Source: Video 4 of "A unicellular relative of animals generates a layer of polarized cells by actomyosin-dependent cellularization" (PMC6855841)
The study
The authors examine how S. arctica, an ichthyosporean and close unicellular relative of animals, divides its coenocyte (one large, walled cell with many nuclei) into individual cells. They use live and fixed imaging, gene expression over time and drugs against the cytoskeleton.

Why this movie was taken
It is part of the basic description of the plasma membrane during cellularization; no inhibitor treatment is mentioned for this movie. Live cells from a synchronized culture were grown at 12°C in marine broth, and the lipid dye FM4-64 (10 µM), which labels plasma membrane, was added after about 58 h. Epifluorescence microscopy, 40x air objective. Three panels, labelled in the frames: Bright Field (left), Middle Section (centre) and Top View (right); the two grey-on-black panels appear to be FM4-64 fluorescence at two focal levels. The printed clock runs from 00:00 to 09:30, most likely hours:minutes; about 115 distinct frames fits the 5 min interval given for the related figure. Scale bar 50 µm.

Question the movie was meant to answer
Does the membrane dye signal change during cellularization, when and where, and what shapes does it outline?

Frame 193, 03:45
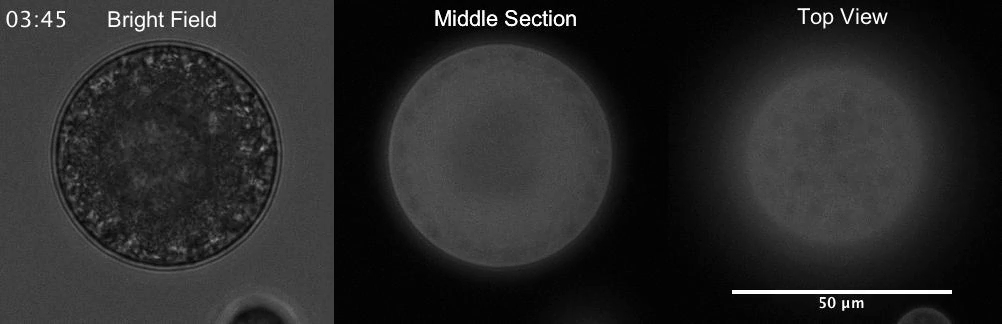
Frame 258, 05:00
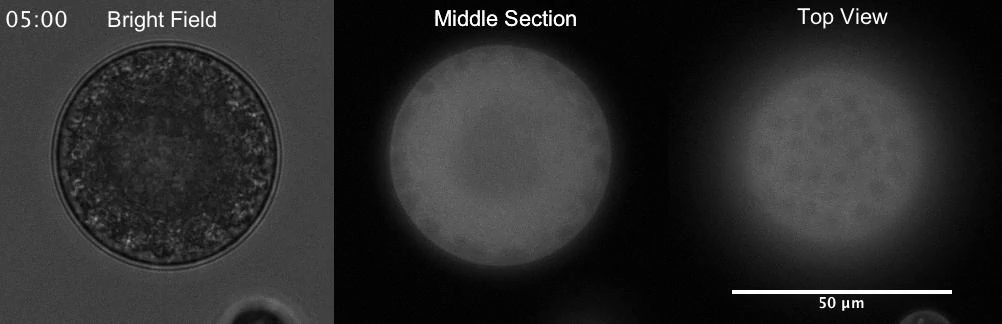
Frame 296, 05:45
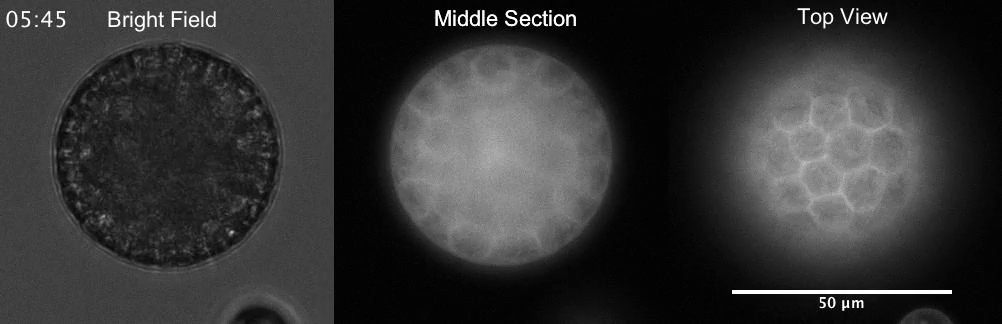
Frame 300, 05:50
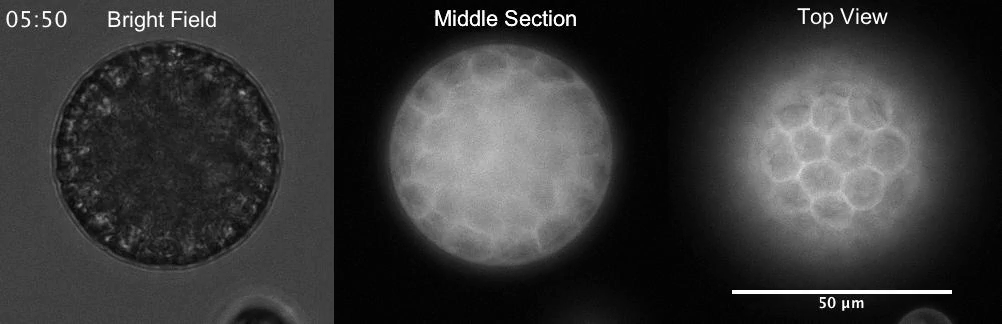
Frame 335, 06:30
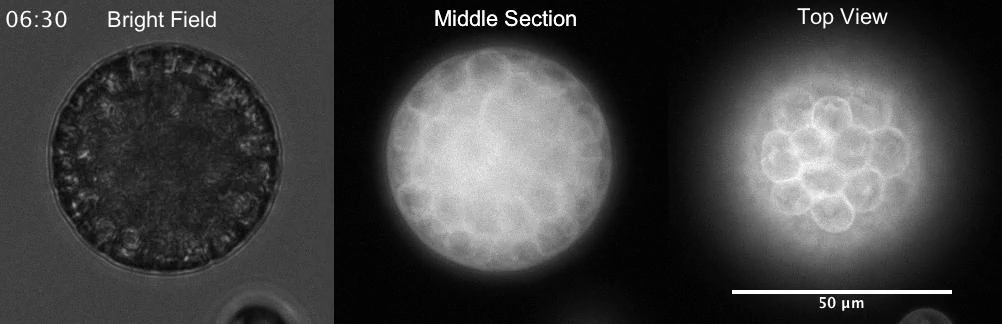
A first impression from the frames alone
The cortical dye pool seems to fade as furrows appear, and bright signal re-forms around the core. Seen: after five hours of steady rise, the cap looks dimmer at 05:05 than at 05:00, just when the first bright furrows appear, and the dye-excluding bodies lose contrast there. By 05:25 the mid-plane gradient has inverted: the cortical few micrometres are relatively dark and a bright belt surrounds the core. Inference: membrane carriers already loaded with FM4-64 may leave the cortical cytoplasm, fusing into furrows or being pushed inward with the furrow front. The slow early loading would then have marked the reservoir that supplies the new membrane. Alternatives are geometric crowding of converging radial sheets, a small focus change at 05:05, or nuclei moving deeper and diluting the cortical signal.

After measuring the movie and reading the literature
Dye front moves inward; surface fading is inconsistent
As this many-nucleated cell begins dividing itself up, bright membrane signal sweeps from the edge to the centre; the surface does not dim in this movie or in one other, but the outer layer does dim in one solvent-control cell, so whether older membrane feeds the new walls stays open.

The test that would decide where furrow membrane comes from, washing dye out before furrows form, is absent from all movies. What follows is about where signal is, not where membrane came from.

In this movie the surface does not fade. Cap brightness rises from 86.1 to 88.7 between 05:00 and 05:05 and reaches 117 by 05:25. Outside the furrows it is level at onset, then rises, and no central-cap step is negative before 05:30. Video 3 also shows no cap fade, so the count is 0 of 2.

The mid-plane inversion is real. The brightest radius moves from 15 um to the centre between 05:00 and 05:35. An inward front appears in 3 of 3 untreated or solvent-control cells. Here the change is mostly gain inside: by 05:25 the inner disc has gained 0.27 of the starting total and the outer annulus 0.02. Some details go the other way. The outer band falls back after 05:10, its darkest 5% ends slightly below the starting level, and rim and total dip slightly in the frame before furrows.

The recheck changed my view of how general this is. In the DMSO control of Video 7 the outer band loses 31% of its brightness while the interior gains nearly the same amount: -0.16 and +0.14 of the starting total. The loss begins before furrows are clear by eye. Neighbouring cells do not fall, nor do the LatA and CK666 cells. One MBC cell also loses outer signal, but its interior gains far more than the outside loses. Video 3 shows the opposite, with both zones rising. So strong outer loss occurs in 1 of 3 untreated or solvent cells.

That pattern fits the first reader's idea that preloaded membrane feeds furrows. It equally fits dyed cytoplasm being pushed inward while dye-free nuclei occupy the outer cells; focus in the DMSO cell was not testable. Display-scaled widefield images cannot separate these.

The source paper reports the peripheral increase and inward progress and shows a bright interior in Fig. 2A, but no radial budget. The closest opened study, PMC13710129, finds that high brefeldin A can block invagination and says a cortical reservoir remains unclear. The moving front is already known. Outer depletion is a weak lead from one control cell, not established for this movie or for the species.

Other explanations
1. Preloaded membrane carriers leave the outer cytoplasm and supply furrows: about 25% as a real contribution, about 5% as the main source in this movie. For: DMSO near-balance (-0.16 / +0.14) and both arcs of that cell agree (mean 0.69 and 0.68); MBC big cell outer mean 1.00 to 0.78 by frame 318, though its inner gain (+0.65) far exceeds its outer loss (-0.11) and late values suffer from shape change. Against: Video 3 none, Video 4 nearly none; carriers never resolved.
2. Dyed cytoplasm is pushed inward while dye-poor nuclei/cytoplasm fill the outer cells: about 40% as a cause of outer dimming where it occurs. For: nuclei stay cortical at this stage (Fig. 2B) and exclude dye. It also gives inner/outer balance without carriers. Not measured.
3. Focus change: about 5% for the onset in Video 4 (bright-field sharpness 22.8, 22.8, 24.5 at 05:00-05:10, falling later). Not excluded in DMSO, where no second plane exists.
4. Exposure, bleaching or rescaling: about 2% in Video 4; unlikely in DMSO because neighbours do not fall, and LatA (mean 1.05) and CK666 (1.09) do not fall over the same frames, though panels may be scaled separately.
5. Visual contrast beside bright new lines, as the reason for the reported cap fade: about 75%; inference.

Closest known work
Nearest opened: PMC13710129 (same species). Same: live FM4-64 furrows, dye-excluded nuclei, furrows converging at the centre; high brefeldin A interferes with or blocks invagination, so membrane delivery is implicated. It says it is unclear whether a cortical membrane reservoir exists. Left as new: only a radial dye budget, and an outer loss that is strong in 1 of 3 untreated/solvent cells. PMC6855841 (opened, source): same furrow brightening and inward progress, no budget. PMC11974727 (opened, chytrid): centrosome vesicles mark furrow sites; different mechanism. Abstracts only: PMC10445802 (fly endocytic recycling for fast furrows), PMC1698916 (Golgi vesicles in fly cellularization) and PMC4359736 (dynamin at fly furrows). Lecuit and Wieschaus 2000 and Figard 2013/2016, on fly membrane reservoirs, are cited within PMC13710129 and were not opened.

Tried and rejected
Cap drop sought by mean, 10th percentile, non-furrow area and central box: none found. The same radial test that finds almost no loss in Video 4 does detect a 31% loss in DMSO and none in LatA or CK666, so the test can find a case. My first submission called the dip unrepeated; the Video 7 control shows otherwise and I have changed that.
Discarded measurements: Video 3 profiles in checks (wrong centre; replaced by). Video 7 in checks and the MBC part of a check (wrong centre or radius; a check replaces them for the big MBC cell, a check/42 for DMSO). The small MBC cell gave contradictory results with two fitted radii (R 33 and 43: outer sum change -0.03 against -0.11) and is not counted. Late MBC-big 5th percentiles (about 0 at frame 318) include gaps outside the changed outline. Background offsets in a check are estimates. Uniform-shell model rejected for 05:15-05:25 only. Literature searches found no FM-dye cortical depletion report in the results returned.

